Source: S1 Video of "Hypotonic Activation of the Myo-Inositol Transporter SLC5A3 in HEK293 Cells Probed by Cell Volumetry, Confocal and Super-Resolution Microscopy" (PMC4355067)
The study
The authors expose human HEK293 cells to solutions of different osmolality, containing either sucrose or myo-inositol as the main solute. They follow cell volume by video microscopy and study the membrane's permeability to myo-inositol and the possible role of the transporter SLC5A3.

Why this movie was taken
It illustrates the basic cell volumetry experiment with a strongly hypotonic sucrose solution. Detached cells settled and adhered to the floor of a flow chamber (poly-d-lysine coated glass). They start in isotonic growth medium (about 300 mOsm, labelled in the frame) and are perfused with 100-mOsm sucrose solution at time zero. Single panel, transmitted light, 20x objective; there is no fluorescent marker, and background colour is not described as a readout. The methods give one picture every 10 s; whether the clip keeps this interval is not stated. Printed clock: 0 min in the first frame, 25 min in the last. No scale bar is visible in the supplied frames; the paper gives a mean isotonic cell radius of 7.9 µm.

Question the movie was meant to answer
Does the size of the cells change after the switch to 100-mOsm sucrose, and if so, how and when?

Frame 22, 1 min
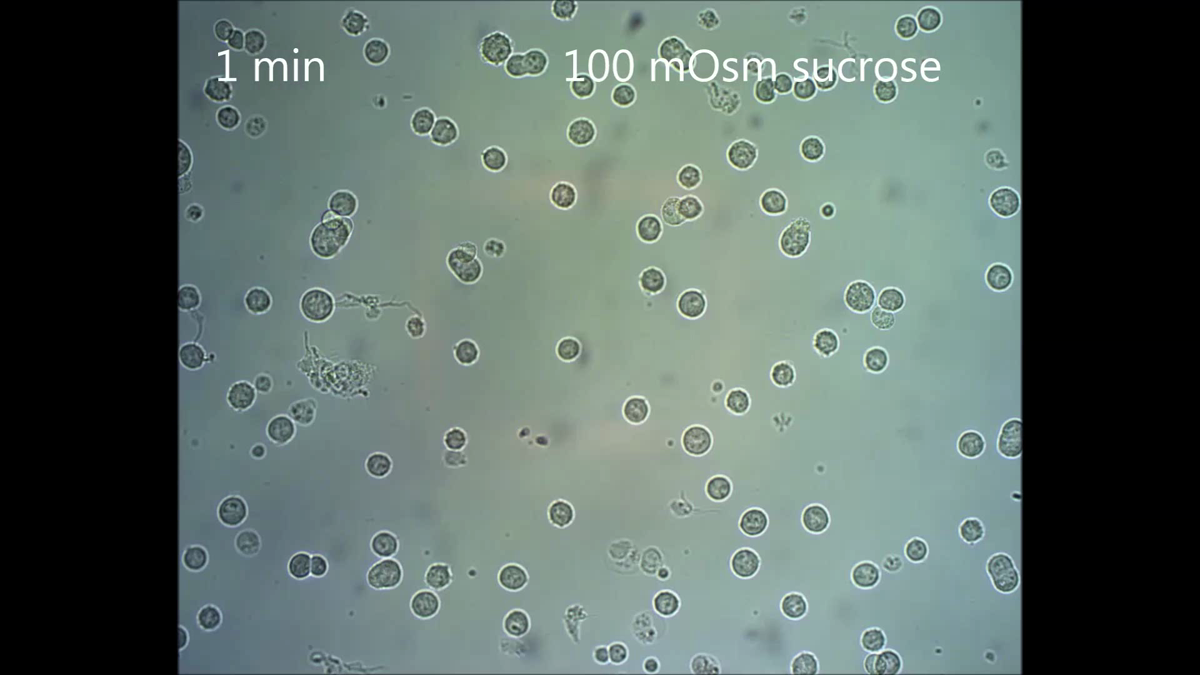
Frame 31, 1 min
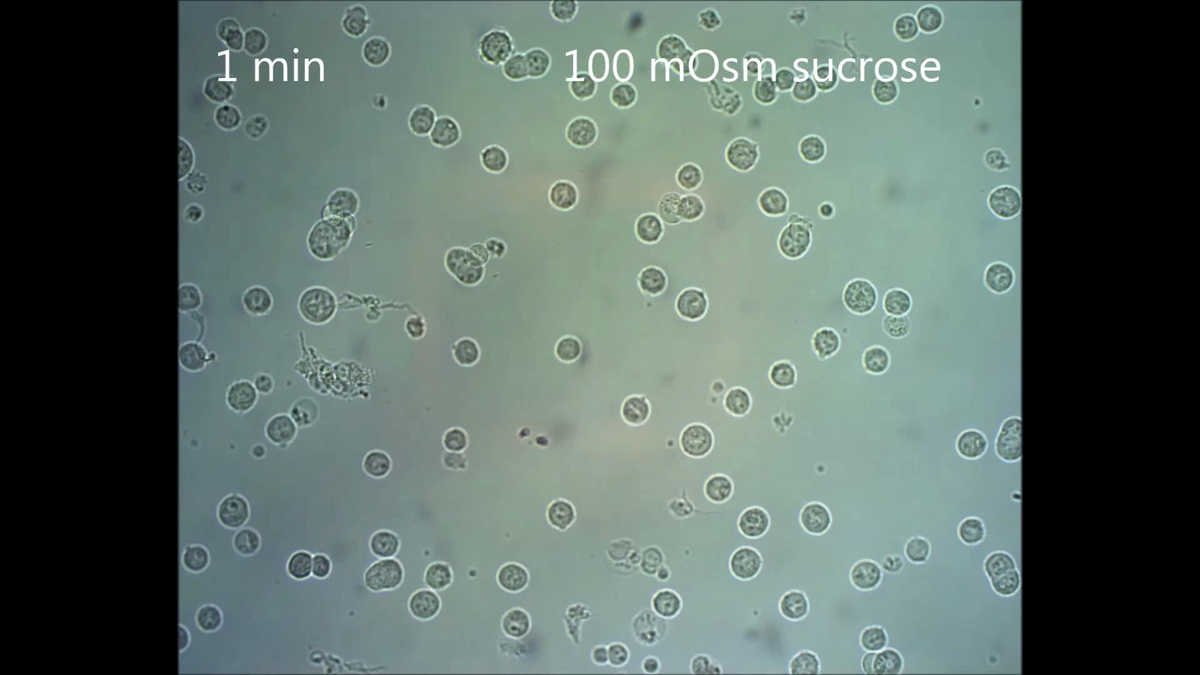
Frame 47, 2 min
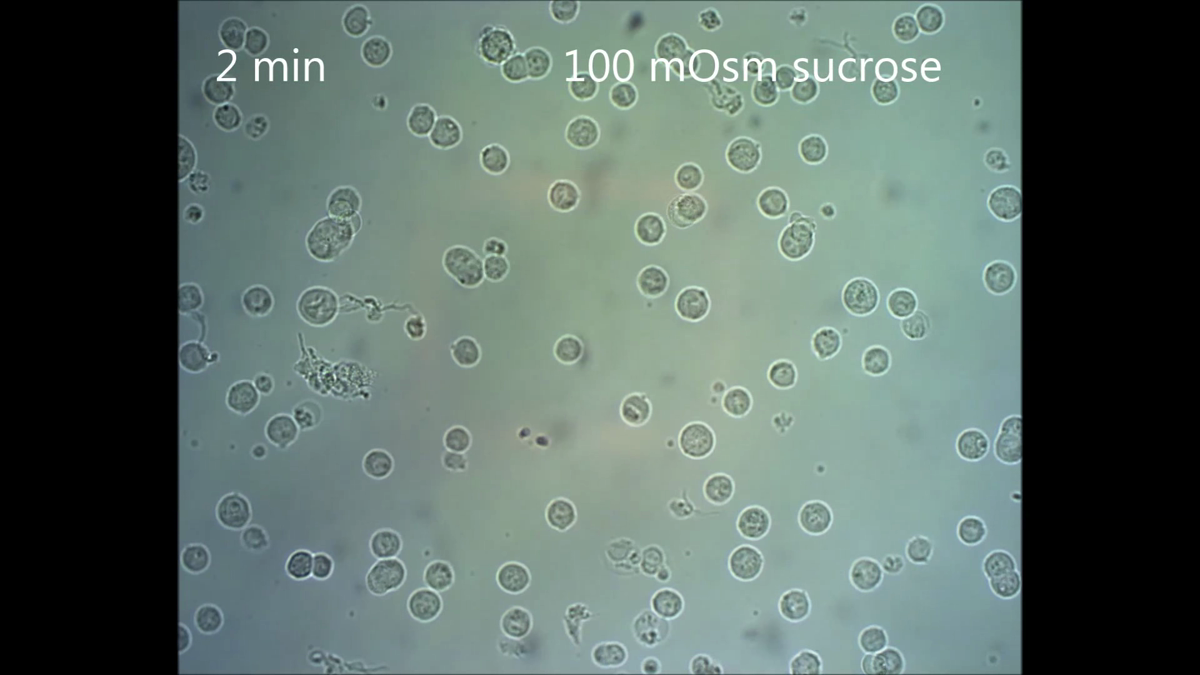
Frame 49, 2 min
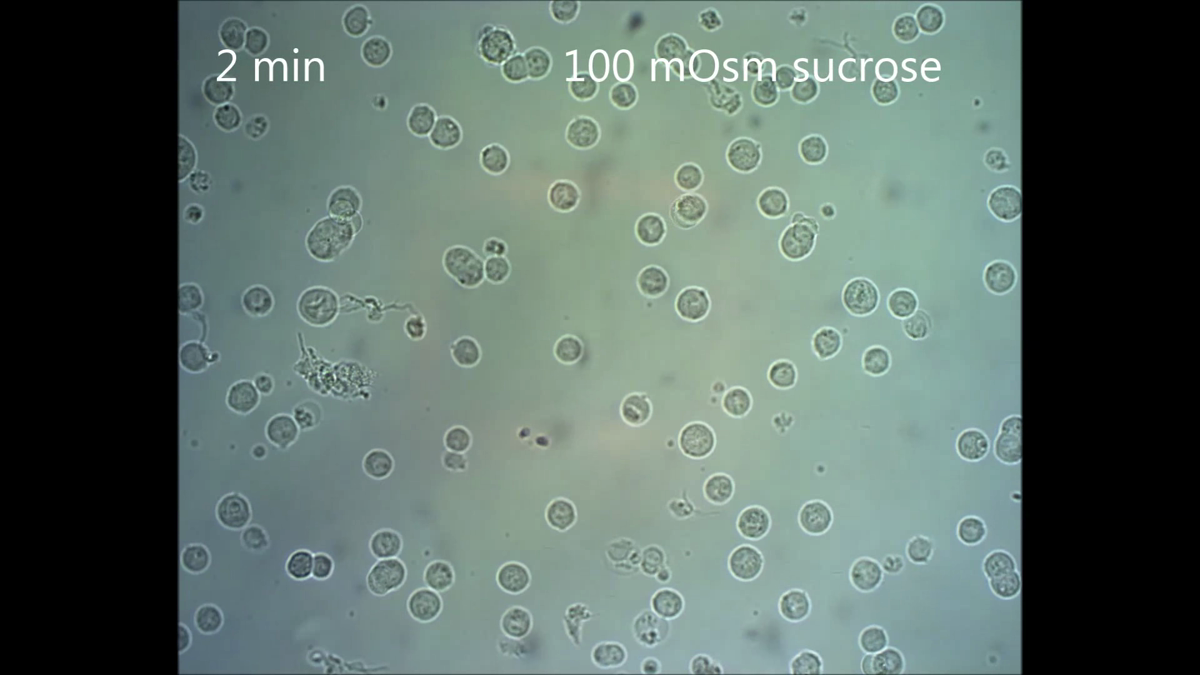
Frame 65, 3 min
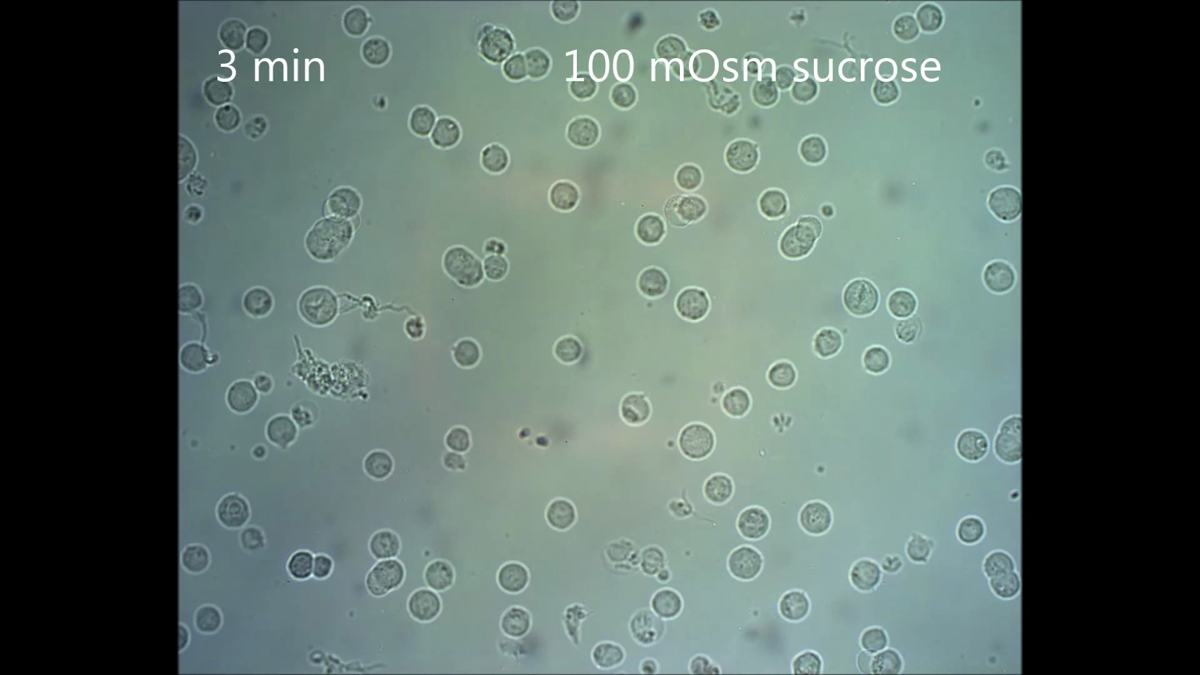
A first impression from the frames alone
A body judged damaged swells into a thin-walled sphere, then shrinks steadily and regains dense, bright contents. This body is grainy early on. By about 3 min it is a pale sphere with a very thin outline. It then narrows over the same minutes as its healthy neighbours, has a crisper outline by about 8 min, holds bright granules or inclusions from about 11 min, and ends small and angular. A ruptured cell should stay a ghost or disperse. Swelling followed by shrinkage in unchanged solution needs a membrane that first holds an osmotic gradient and then loses solute. Inference: it may be a blebbed or injured cell that still regulates its volume, or a leaky envelope that slowly deflates as solute escapes. The second case matters for the assay, because passive leakage would copy regulatory volume decrease in outline measurements. The notes follow its sliding and swelling but not its later shrinkage.

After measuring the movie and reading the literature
A frail-looking cell also swells, then shrinks
One pale, thin-walled cell that looks damaged swells in dilute sugar water and then shrinks and darkens as intact neighbours do, so it was probably not burst, but the film cannot tell active volume control from passive loss of salts.

First, what is missing: no dye, no channel block, no focus series and no second movie. Whether the shrinkage is regulated or passive therefore cannot be tested here, and the main claim concerns one body.

That body is real and behaves as described. In isotonic medium it is a grainy, low-contrast sphere beside a small dark cell. In 100-mOsm sucrose it swells, its wall thins and its contents fade. It rolls over the dark neighbour, returns, and by about 3 min is shrinking, first as a smooth sphere, later as an angular, knobbed body with bright grains. Volume from its free arc rises to 1.72 times isotonic, is 0.92 at about 10 min and ends near 0.73. Height and left-side distance shrink too, so overlap does not explain the narrowing.

Eighteen isolated neighbours rise to a median of 1.82 and fall to 1.06. In matched windows, none of the 18 starts shrinking earlier, declines faster from 3 to 11 min or ends lower. But one of 18 has a steeper best five minutes, one of 18 reaches half of its fall earlier, and the straightness of the decline is ordinary. The missing pictures at the peak and the angular end shape weaken the onset and end values.

Contrast fades at peak swelling and then more than recovers; intact cells do likewise. Dense contents can return simply because water leaves around retained material. Of six ghosts or clumps, including two cells seen to rupture, none gains contrast. So this body was probably sealed. A second thin-walled body measurably shrinks after swelling; about three more look similar but could not be measured.

The solution contains impermeant sucrose and little salt. Any membrane that passes small ions but not sucrose will lose salt and then water. The source paper models normal volume decrease this way and plots its average course. Its S1 Fig shows knobbed, angular cells in the same solution, so the final shape need not mean damage. The nearest other paper, on CHO cells, finds shrinkage even in iso-osmolar sucrose and after pump inhibition. The concern that leakage can copy regulatory volume decrease is sound but already implied in print.

Left as new: one damaged-looking body compared with intact cells in the same field. The observation is confirmed, the interpretation partly supported, the cause untested. It is a modest case of known osmotic behaviour.

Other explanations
1. Ordinary RVD in a living, blebbed cell (about 42%). For: same sequence; 1 of 18 intact cells has a steeper best 5-min rate and 1 of 18 reaches half of its fall earlier; angular, knobbed outlines also appear in the paper's transmitted-light pictures of cells after 5 and 10 min in 100-mOsm sucrose. Against: low contrast already in isotonic medium, onset earlier than 18 of 18, end below 18 of 18.
2. Passive deflation of a leaky but sucrose-tight envelope (about 43%). For: early onset and undershoot. Against: no dye or blocker; undershoot uncertain; straightness not distinctive.
3. Rolling, overlap or focus only (about 5%). For: the body does roll across frames 44-65. Against: arc, height and left distance all shrink, overlap is on the right, and a static clump at (783,420) keeps a 6.7-7.2 px radius from frame 32 on while 0 of 6 ghosts or clumps darken.
4. A tension tear with reseal, or shedding of contents (about 10%). For: late knobs; frames 47-63 unmeasured. Against: no sudden drop in the measured part.

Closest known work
Nearest opened paper: PMC7750460. Same: CHO cells in hypotonic sucrose swell within 2 min and then shrink (type D, 25 of 36); they shrink to about 50% even in iso-osmolar sucrose and still shrink strongly after ouabain; model of ion loss with impermeant sucrose. It also describes bleb-derived spherical "cell-vesicles" and ruptures, in very dilute electrolyte and distilled water, not in sucrose. Differs: other cell type, no damaged-looking body compared with intact cells in one field. What is left as new is only that comparison, for one body.
PMC4355067 (source, read in part): same course in intact HEK293 cells.
PMC3720895 (opened): pore-impermeable sucrose prevents swelling of electrically permeabilised cells; same colloid-osmotic logic, different injury.
PMC11599563 (opened): vacuoles during and after RVD in hypotonic medium, including HEK; possible identity of the bright grains, also seen in an intact neighbour at (740,158); untested.
PMC7177368, PMC10753850 (openings only): blebs; no volume-recovery result seen.

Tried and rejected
Tracing through frames 47-63 (unreliable, excluded). Automatic outlines of ghosts near (637,628) and (246,545) (tracer drifted; fixed-region contrast used instead). First runs that failed: a check (plotting error), a check (no output), a check (second body at early frames). Circle search on two further thin bodies failed: it jumped between edges. Permeability of about 4.4 nm/s for the body against 3.0: windows differed and the paper's mean radius was used; not relied on. Straight decline as a sign of leak: dropped, since neighbours reach R2 0.99 too. Cell size as the cause of early onset: correlation of isotonic radius with onset only 0.20 in neighbours. Searches for volume recovery in detached blebs or dying cells gave no direct match.

